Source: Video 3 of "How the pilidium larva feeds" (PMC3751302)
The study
The authors film lab-reared pilidium larvae of the nemertean worm Micrura alaskensis, held in place among small algal cells, to work out how this larva feeds. Larvae in the study were two to four weeks old; the exact age of this one is not stated.

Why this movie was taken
It is a low-magnification, real-time side view of one untreated larva; a companion movie gives the frontal view. The larva is held by suction at its apical tuft on a fire-polished glass capillary (right; opening 30-50 µm in this study), so the apical end points right. The body has anterior and posterior lobes and a pair of lateral lappets, edged by a ciliated band; between the lappets a funnel leads to a round stomach. Small bright dots in the water are food cells, most likely the cryptomonad alga Rhodomonas. Colour stereomicroscope video, single panel, no fluorescent marker; a red stomach colour is typical of a cryptomonad diet. No clock or scale bar; frame interval not stated, and many frames are duplicates.

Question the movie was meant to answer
How do the larva's lobes and lappets behave while algal cells pass by, and what happens to those cells?

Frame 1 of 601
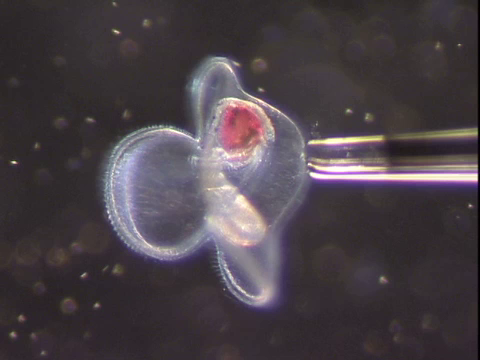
This pilidium is a swimming, feeding larva whose ciliated band both propels it and draws water toward its mouth. Two lappets and the anterior and posterior lobes carry the band and border a vestibule, from which a funnel leads to the stomach. Most of the body is thin epithelium around clear gel crossed by fine strands, probably muscle, that could reshape the lobes and lappets. Held by its apical end, the larva cannot swim away, so its cilia should drive water past it. The experiment asks whether the larva simply sieves this flow or moves its lobes and lappets in response to individual algae.

Here the larva is open and extended: the near lappet is spread as a broad, rounded sheet with a smooth, unfolded edge, and both lobes project sideways. Cilia fringe the lappet and lobe margins, but one frame cannot show their beat. The thick-walled stomach is packed with red material, so this larva has already been eating, most likely cryptomonads whose pigment remains during digestion. The pale oblong mass beside the stomach may be juvenile rudiment tissue, though part of the funnel wall is possible. Algae surround the larva, but none can be identified inside the vestibule, and no capture response is evident yet.

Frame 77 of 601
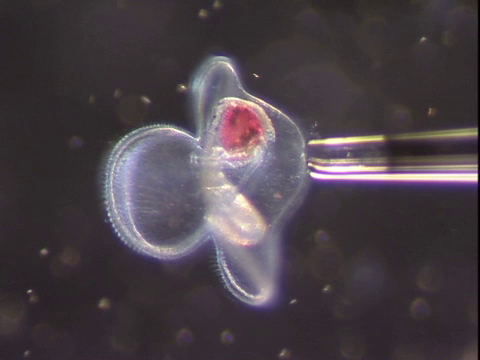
The larva stays in its open, water-processing posture. Both lobes and the near lappet keep their outlines, with no inward curl or lasting contraction, so the muscles that could reshape them show no visible response yet. Outside, every alga that can be followed close to the apical side moves toward the body, as expected if the ciliated band draws water toward a tethered larva. Cells near the oral side take mixed paths, so swimming or recirculating water probably contributes there.

The stomach contents shift slightly while the stomach wall stays in place: the dark and bright patches in the red mass rearrange. Cilia lining the stomach are probably stirring the food, which would mix it with digestive secretions.

Late in the interval a small reddish spot appears over the lower part of the lappet, and another shows over the clear body near the apical side. These are probably algae, but in side view they could be passing in front of or behind the larva, so neither counts as a capture.

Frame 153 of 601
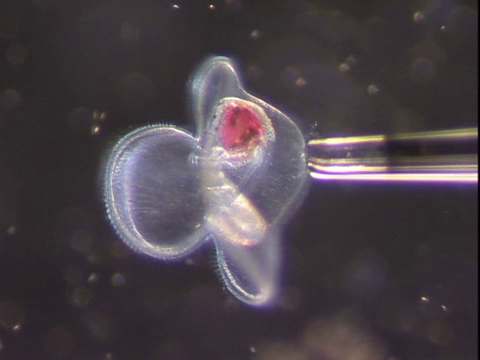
The ciliated band is pulling water toward the tethered larva from its apical side, and two cells, probably algae, show this directly. Both start well off the apical side and approach the body on smooth, nearly parallel paths, covering more distance per step as they near it. Passive drift alone would not explain that speeding-up, and swimming algae would be unlikely to match in both direction and acceleration, so ciliary suction is the better reading, perhaps on top of a slow background drift. A free larva would use the same current to swim apical end first.

The lobes and lappet stay spread without curling, so the muscles show no response to these cells. The spots seen earlier over the lappet and clear body are gone, which fits passers-by, though their fate was not seen. The stomach contents keep rearranging, but no new cell is seen entering, so delivery of water is evident and capture is not.

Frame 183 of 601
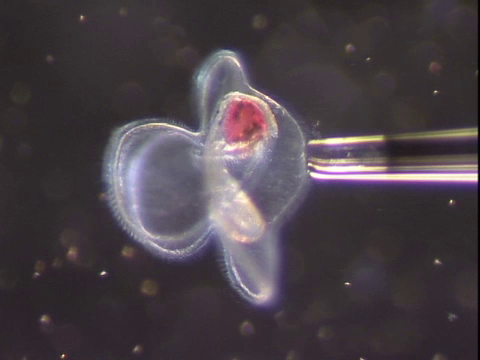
The larva has made its first visible active move: after holding still for most of the interval, its lappets change shape abruptly just before the current frame. The evenly rounded margin becomes blunter with a shoulder, two rim contours separate, and the near lappet's fine streaks go out of focus, so its sheet has probably bulged or swung out of its plane. The rim moves first. Only then do the stomach and upper lobe begin to shift apically and toward the upper lobe's side, while the lower lobe's tip hardly moves. Because the lappet leads the body, fast muscle contraction explains it better than a passive tilt on the tether. Such a movement would change the size or opening of the vestibule and redirect water there.

The trigger is uncertain. One cell, probably an alga, reaches the lower lappet margin shortly beforehand but then travels on past it, away from the apical end, apparently uncaptured. An earlier speck over the lappet base vanishes well before the movement. No alga is seen inside the vestibule or funnel, so a capture attempt is plausible but unproven.

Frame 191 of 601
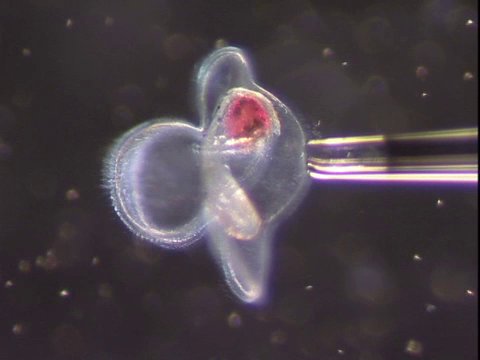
The larva's whole body now swings on its tether while the lappets keep reshaping without closing. Stomach and upper lobe move apically and toward the upper lobe's side, and the lower lobe's tip moves the opposite way, orally. That is what a turn of several degrees about the held apex would do. The swing follows the lappet movement, so uneven ciliary thrust or muscle pull after the response probably causes it. The lappets do more than follow: the shoulder smooths away, and the lower margin draws in toward the body much farther than the stomach moves, bringing the two rim contours closer together. Muscle adjustment in the lappets therefore continues.

Along the oral rim the cilia of the primary band now stand out as separate tufts, where at rest they blur into a beaded fringe. Their beat has probably slowed or stopped there, though focus may contribute.

Algae still drift past the apical side, and a reddish cell at the lappet's outer edge moves clear and escapes. None is visible entering the funnel, so the response still cannot be tied to a capture.

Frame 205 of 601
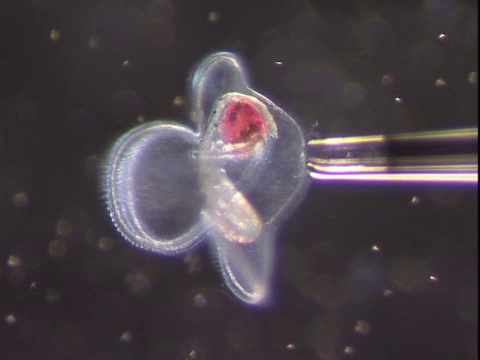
The larva is settling back into its open, spread posture. The lappet becomes evenly rounded, and its two rim contours now run nearly parallel around the oral side. Stomach, upper lobe and lappet ease orally and toward the lower lobe, and the lower lobe's tip swings back apically. All parts therefore retrace the earlier tilt, about half of it so far. The body is swinging back on its tether, probably as ciliary thrust evens out and muscle relaxes. A capture closure would instead be expected to narrow the gap between lappets and body, and none is seen.

Cells on the apical side converge on the body, while those beyond the lappet move away and spread apart. Background drift alone would not produce this pattern. One cell, probably an alga, emerges beside the upper lobe, near the gap leading to the vestibule, then moves outward. It could have passed behind the lobe, so neither entry nor rejection is shown.

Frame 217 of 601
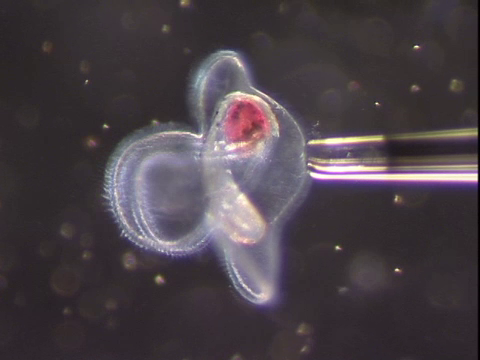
The larva makes a second fast lappet movement, and this time algae lie right beside the part that moves. It holds its spread posture for most of the interval, then one lappet rim pulls sharply inward, away from the upper lobe, and stays there in the current frame. The other rim keeps its reach toward the oral side but flattens where it meets the upper lobe, so a wide gap opens between the two rims. Stomach and upper lobe begin to tilt only afterwards, and the inner rim moves much farther. Contraction of one lappet's margin is therefore the better explanation.

Three cells, probably algae, pass close along this margin just before. One sweeps on and leaves. The other two, nearer the upper lobe, slow as the rim pulls in, and one clearly turns back toward the margin. The opening gap has probably drawn in water. In the study's high-speed side view of another larva, the same local pull of one rim carries an alga over the edge and into the space between the lappets. Contact by an alga is thus a likely trigger here and a capture attempt a likely meaning, but no alga is yet seen inside.

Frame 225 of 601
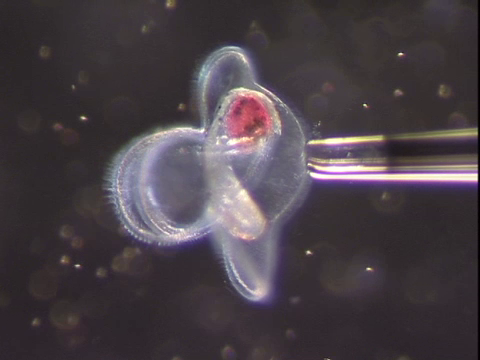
The larva relaxes the second lappet movement, and a small reddish speck, probably an alga, now lies over the lappet base. The inner rim spreads back toward the upper lobe early on, so that contraction was brief. The two cells beside the upper margin come right up to the ciliated edge and are lost there, and the speck appears just inside within a few frames. One of them may have been drawn between the lappets, though the crossing itself is not seen.

The oral-side and lower margins then draw inward, and the inner rim separates again from the outer one low on the lappet. A bright streak on the inner rim may be a fold catching light; it cannot be called a captured alga. Stomach and upper lobe tilt farther apically, but the lower lappet margin moves farther still.

Water still reaches the apical side, but the outflow beyond the lappets has slowed: cells there take clearly shorter steps than during quiet periods. The cilia of the oral rim stand out as separate tufts, so their beat has probably slowed or stopped locally. One probable alga emerges beside the upper lobe and drifts slowly outward, perhaps having passed behind it.

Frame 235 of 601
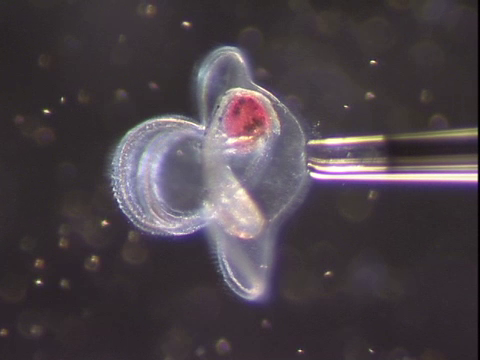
The larva reshapes its lappets again, this time swinging the whole pair toward the upper lobe. Upper and lower margins move that way together while the oral reach hardly changes. Most of the shift comes in one step midway and then holds. The stomach and lobes stay nearly in place, so muscle acting on the lappets explains this better than body tilt. The inner rim now shows several parallel folds and the earlier bright streak has faded, supporting a fold rather than food.

The ciliary current continues. Cells on the apical side still converge, and one reaches the lower lobe and is lost against it. Around the time of the swing, a probable alga appears just outside the lower lappet margin and travels away, having slipped past or out from between the lappets. The reddish speck near the lappet base sharpens but barely moves. It was not there before the last contraction, so a newly arrived alga held between the lappets is more likely than a part of the tissue, though side view cannot yet rule out the outer surface.

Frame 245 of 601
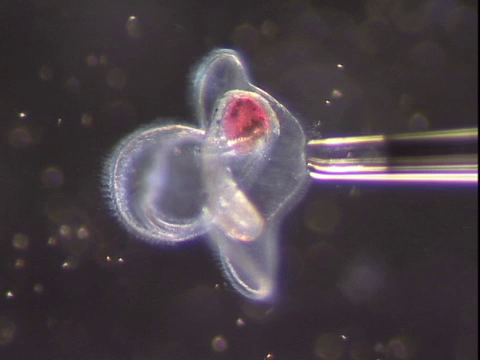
The larva makes another fast lappet movement after easing its lower margin slightly back toward the lower lobe. Just before the current frame, the lappet pair swings farther toward the lower lobe, undoing the previous swing, while the near-vertical stretch of the inner rim bends inward, blurs and loses its parallel folds. The stomach, pale mass and lobes barely shift, so muscle within the lappets is a better explanation than body tilt. The inner sheet has probably bulged or turned out of the focal plane, reshaping the vestibule, while the outer rim stays spread with its cilia extended.

Cells still leave, though more slowly than in quiet periods. Two probable algae appear close together just outside the lower lappet margin, before the movement, and travel off side by side. Another crosses the lower lobe to its oral side and leaves, having passed in front of or behind it. The speck near the lappet base stays nearly fixed through the movement. Since it arrived only recently, it is probably an alga held in still water or resting on the lappet, not yet carried toward the funnel. No capture is completed.

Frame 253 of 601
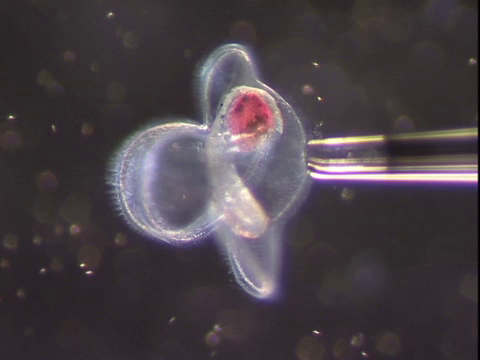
The larva keeps its inner lappet rim bent for a moment longer, then lets it straighten, and a second probable alga comes in at that rim. A small sharp speck first shows on the bent rim itself, moves quickly inward over the lappet as the rim begins to straighten, then slows to a creep toward the body and lower lobe. An alga drawn in by the moving rim would behave like this. It is the best candidate yet for entry into the vestibule, although a path along the outer surface cannot be excluded.

The bent rim then straightens toward the oral side and the folds low on the lappet open out, widening the clear space between rim and body. Muscle relaxation with recoil of the gel is likely. Over the same frames the upper lobe, stomach and outer lappet tilt apically, so a body swing overlaps the lappet movement, but it cannot explain a rim that moves the opposite way. The oral cilia stand out strongly as separate tufts.

The earlier speck near the lappet base keeps its place close to the upper lobe. No cell is seen entering the funnel.

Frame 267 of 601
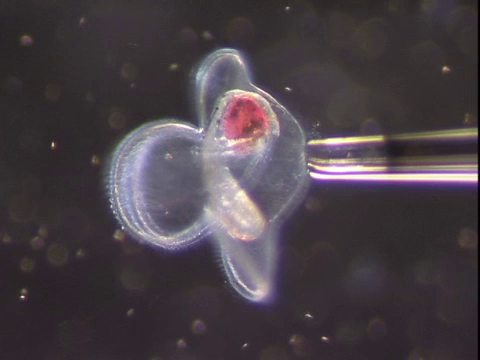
The larva widens its lappet sheets again while its body swings back to the oral side. The swing begins after a brief pause and then proceeds smoothly: stomach, upper lobe and lappets move orally and toward the lower lobe together, as expected if the body tilts on its tether. The inner lappet rim travels farther than the stomach and the lower margin spreads outward, enlarging the clear area between rim and body. Muscle relaxation or gel recoil in the lappets therefore probably adds to the tilt.

The candidate alga over the lappet no longer moves toward the body. It travels steadily toward the lower, oral side, about three times as far as the tissue. A particle carried by slow water between the lappets, or sliding on a lappet, would do this. The other speck, the one that has lain near the lappet base since the second contraction, brightens and sharpens but moves little more than the tissue. Two probable algae are therefore now lingering over the lappet, while cells outside pass much faster. Neither reaches the funnel, so retention is likely and ingestion is not shown.

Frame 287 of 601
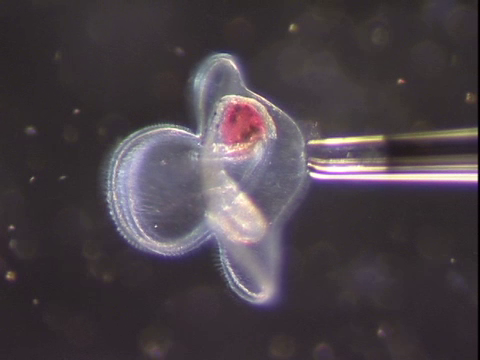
The larva now holds its lappets spread and swings slowly on its tether toward the lower lobe. Stomach, upper lobe and lappets move together by similar amounts, and the lappet outline and double rim keep their form. This fits body tilt, perhaps from uneven ciliary thrust, better than a new muscle contraction.

Against that steady background the two specks behave differently. The candidate alga lower on the lappet creeps toward the lower, oral rim nearly three times as far as the tissue, slowing as it goes, so it is not fixed in the wall. Algae just outside leave far faster. It is probably in slow water within the vestibule or sliding along a lappet surface, but it is not heading for the body. The upper, reddish speck moves only a little more than the tissue and stays visible. It may be resting against a lappet or hanging in nearly still water.

Algae still approach apically and leave beyond the lappet, and their outflow is quick again. None enters the funnel visibly.

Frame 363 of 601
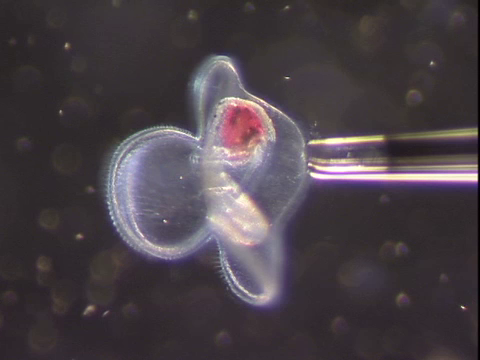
The larva keeps its vestibule open and its lappets spread. The outline and double rim persist, and a slight further swing toward the lower lobe carries stomach and lappets together, so no muscle response is evident.

The two specks over the lappet now travel toward the body. The lower one, which had been moving toward the rim, nearly stops, dims, then reverses and slows again. The upper one creeps toward the lower lobe, brightens and fades, then moves inward faster at the end. Both move farther than the tissue and on different courses, so neither is fixed to the lappet. They are probably algae in slow water inside the vestibule, with cilia on the inner surfaces perhaps turning them toward the funnel, although sliding along an outer surface remains possible.

Outside, algae continue to come and go much faster. Neither speck reaches the funnel, so this strengthens the case for retention but does not show ingestion.

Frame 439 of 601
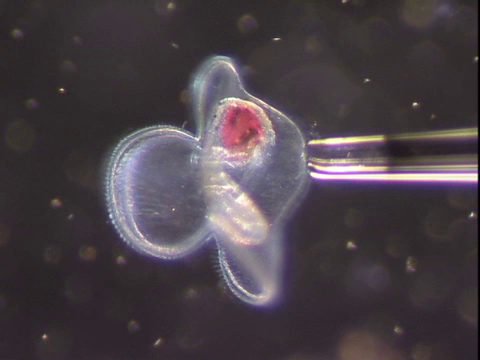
The larva carries its first retained alga down the funnel to the stomach. The upper speck moves inward to the lappet base, dims for a few frames as it passes behind denser tissue, then reappears beyond it as a small streak. From there it follows a single smooth path between the pale mass and the stomach, curves up to the stomach's lower, apical wall and fades there. This is the course of the buccal funnel. Its steady speed, about a third of that of algae leaving outside, fits transport by funnel cilia; in this species a pair of ciliated ridges lines the funnel (PMC3014920). Passage through the sphincter into the stomach is not resolved, but capture and delivery are.

Lappets, lobes and stomach wall keep their positions throughout, so this stage needs no visible contraction. The lower speck stays almost still at first, then turns toward the body and upper lobe, moving faster late in the interval, as in weak flow inside the vestibule.

Outside, several cells appear together off the lappet's oral edge and are carried away much faster. Their origin is unseen, so they are not evidence of rejection. The red stomach contents keep rearranging.

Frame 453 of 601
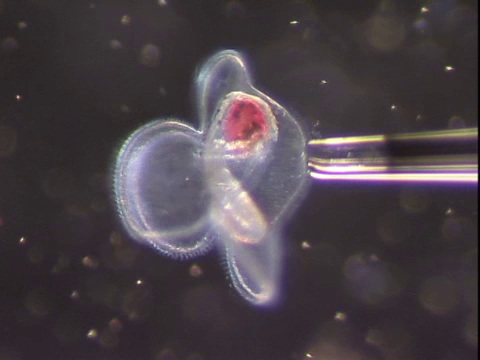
The larva contracts part of one lappet, ending the long stretch in which its vestibule stayed open without muscle activity. The lower rims lie together at first. The blurred lower edge of one lappet then pulls well in toward the middle while the other, ciliated rim stays extended, and the separation persists. Only afterwards do the stomach, upper lobe and lappets shift slightly apically and toward the upper lobe. That fits body tilt, which cannot explain the earlier, larger movement of one edge, so one-sided muscle contraction is more likely.

The probable alga over the lappet stays almost still until that edge pulls in. It then travels quickly toward the upper lobe and slightly toward the body, much farther than the tissue. The contraction probably redirected water in the vestibule and carried the cell along, which strengthens the case that it lies inside. What triggered the contraction is unclear, and the cell has not visibly entered the funnel, so swallowing remains unproven.

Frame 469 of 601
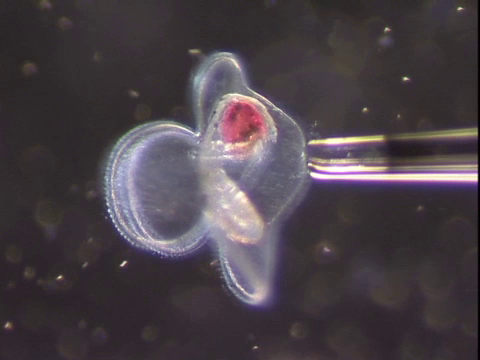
The larva undoes the one-sided lappet contraction, and the second alga reaches the mouth of the funnel. The indented lower edge springs back first and fastest, then closes more slowly on the ciliated rim until the two lie nearly together. Stomach, upper lobe and lappets tilt a little farther apically and then swing orally. The lappets' oral margin moves clearly farther than the stomach, so muscle relaxation or gel recoil probably adds to body tilt.

The alga that was swept toward the upper lobe and body keeps going while the edge springs back. It slows, dims at the lappet base, between the stomach and the pale mass, and moves in over the denser tissue there. This is the place where the first retained alga entered the funnel. It is then hard to see, but its position fits a cell starting down the funnel. The contraction thus ended a long wait over the lappet by moving the cell to the funnel, which is what a feeding movement should do.

The current continues outside: one probable alga crosses the lower lobe and emerges at its oral margin, while another drifts to the lower lappet rim and is lost there, with no visible contraction following.

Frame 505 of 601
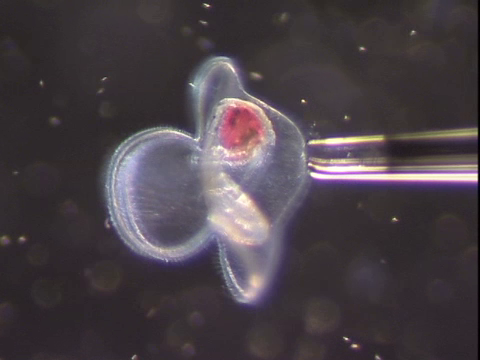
The larva delivers its second alga to the stomach while the vestibule stays open and the body finishes swinging back. The cell lost over the lappet base reappears as a small streak beyond the dense tissue and follows the same curved path between pale mass and stomach as the first one. It is lost at the stomach's lower, apical wall. Entry into the stomach is not resolved, but this is a second alga carried down the funnel, again with no lappet movement during transport, which points to funnel cilia.

Much later, one probable alga crosses the lower lobe from apical to oral side, then speeds away outward, uncaptured. Just before the current frame the lower lobe changes shape: its tip swings orally and slightly back, its apical side bows outward, and the lobe looks slimmer. The stomach and upper lobe shift only slightly toward the lower lobe, far less than the lobe tip moves, so lobe muscle contraction is more likely than body tilt alone. The larva could have responded to the departing cell, but that pairing is uncertain. A pale patch now at the lobe tip may be folded or edge-on tissue; it cannot be called food.

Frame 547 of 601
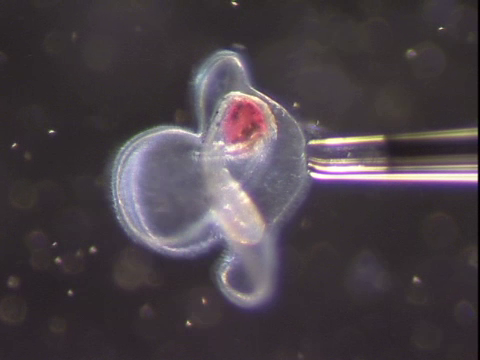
The larva uses its lower lobe twice in this interval. First it completes the fold already under way: the tip swings farther orally, the pale patch at the tip sharpens, and within a few frames the lobe is back to a tapered flap and the patch is gone, supporting a transient fold. The body hardly moves meanwhile, so this was lobe muscle acting almost alone.

After a quiet stretch comes a different movement, just before the current frame. The lower lobe turns from a straight, tapered flap into a hook: its ciliated oral margin bows toward the lappets and a notch forms near its base. The lower lappet rims then part, and the near lappet's fine streaks go out of focus. Stomach and upper lobe tilt apically and away from the lower lobe only after the hook has formed. Coordinated contraction of lobe and lappet muscles is therefore more likely than rigid motion.

Such curling could steer water or food toward the vestibule. As it begins, one probable alga coming from the apical side is passing beneath the lobe tip, and it then turns toward the lappets. Other cells lie at the lower and outer lappet margins, so the trigger is uncertain. None visibly enters the funnel.

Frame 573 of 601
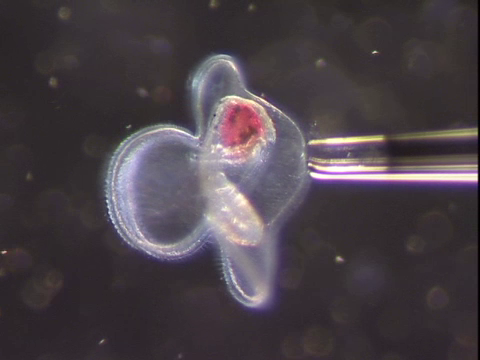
The larva releases the hooked lobe and restores its open feeding posture, and the alga it was reacting near gets away. The lower lobe uncurls quickly at the start: its ciliated oral margin swings away from the lappets, the basal notch disappears and a straight, tapered flap returns. The parted lower lappet rims draw together over the same early period until they run nearly parallel. Stomach, upper lobe and lappets ease orally and toward the lower lobe later and more slowly, while the pale mass broadens again, so body roll or tilt also reverses. Because uncurling leads the body swing, muscle relaxation with recoil of the stretched gel and epithelium probably drives it, so the hook was a brief, reversible contraction.

The probable alga below the lobe keeps moving in toward the lower lappet margin while the rims are parted, against the usual outward flow there. It reaches the ciliated edge as the rims come together, then turns and accelerates away. The hook and parted rims probably drew it in, but it escaped at the margin, so this looks like a failed capture attempt. Other cells still approach apically, so the ciliary current continues. None visibly enters the funnel.

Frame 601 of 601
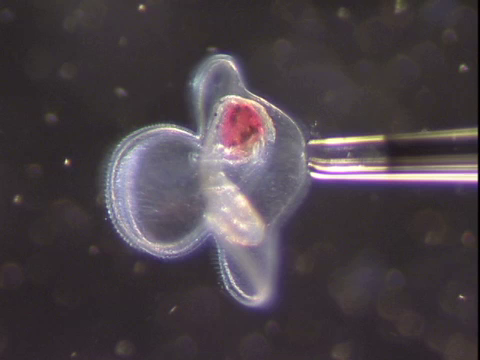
The larva ends the movie back in its open feeding posture, with its cilia still moving water. Lappets, lobes and stomach keep nearly the same form and position, so no new contraction follows the release of the hook. The rearranging red contents again fit internal stirring.

The current is especially clear near the upper lobe. One probable alga approaches from the apical side and takes longer and longer steps until it reaches the lobe tip, as expected where band cilia pull water fastest. Another accelerates toward the lower lobe and is lost against it, and a cell, probably the same one, then emerges orally and speeds away. Farther out beyond the lappets, cells drift slowly, where ciliary flow has probably weakened.

Neither approach triggers a visible lobe or lappet response, so cells passing nearby do not always provoke one. Across the movie, this larva repeatedly reshapes its vestibule. Two probable algae appeared inside after such movements, waited over the lappet, and were carried down the funnel to the stomach, while most others passed by and one was drawn to the margin and lost.

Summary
This larva feeds with three cooperating systems: a ciliated band that moves water continuously, lappets and lobes, probably muscle-driven, that briefly reshape the vestibule, and a funnel that carries captured cells to the stomach. Because the apical end is held, the cilia draw algae from the apical side and send them away beyond the lappets. The larva holds an open posture until a fast lappet movement just before frame 183. More follow near 213–217 and 245. Usually the rim moves first and the body swings on its tether a few frames later, then returns slowly. Around 213–270, outflow beyond the lappets slows to roughly half and oral cilia stand out as separate tufts. One probable alga appears over the lappet base at 223 and a second at the bent rim at 247. The first moves inward, enters the funnel at about 383 and reaches the stomach wall by about 421. A one-sided rim pull at 449 sweeps the second to the lappet base by 459, and it reaches the stomach wall near 487. The lower lobe folds near 507 and hooks near 543–547. A cell is drawn to the lower lappet margin but escapes, and the larva ends open at 601.

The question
The movie answers this largely. The lobes and lappets make brief, reversible, sometimes one-sided movements between long open periods (frames 179–267, 449–469, 505–515 and 543–573). Most algae pass and leave, some without any response (frame 601). Two probable algae were retained: each showed up over the lappet just after a fast lappet movement, lingered for over a hundred frames, and was then followed along the funnel to the stomach wall. How each crossed the lappet rim is not fully seen, and passage through the sphincter is not resolved. Algae lay beside the rim before the second movement and beside the lobe at the hook, so contact is a likely trigger, not a proven one. At least one attempt appears to have failed (547–573).

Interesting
1. One lappet edge pulls in while the other stays extended (217, 453), next to passing cells at 211–217, and two of those cells slow, one turning back toward the margin. This suggests a local, separately controlled contraction that sucks in water. Confidence is moderate to high; the study's high-speed side view of another larva shows an alga carried in by the same kind of rim pull. Local touch with single beads, filmed from side and front together, could test it.

2. Both algae waited between the lappets (223–383 and 247–457) in slow water before entering the funnel, and the second entered only after a lappet contraction. Holding a cell and passing it to the funnel may be separate steps. Confidence is moderate, with two cells. High-speed frontal imaging, with and without muscle relaxant, would test it.

3. During the responses the oral cilia stand out individually and outflow weakens, while apical inflow hardly changes (219–267). Local arrest of the band beside a captured cell could stop it being swept out. Confidence is moderate, because focus also changes and arrest cannot be timed at this frame rate. High-speed imaging of the band during capture would test it.

4. Funnel transport is steady, about a third of the outside speed, with lappets still (391–421, 473–487), so funnel cilia probably drive it. Confidence is fairly high. Blocking ciliary beat locally, or imaging the ciliated ridges as a cell passes, could test it.

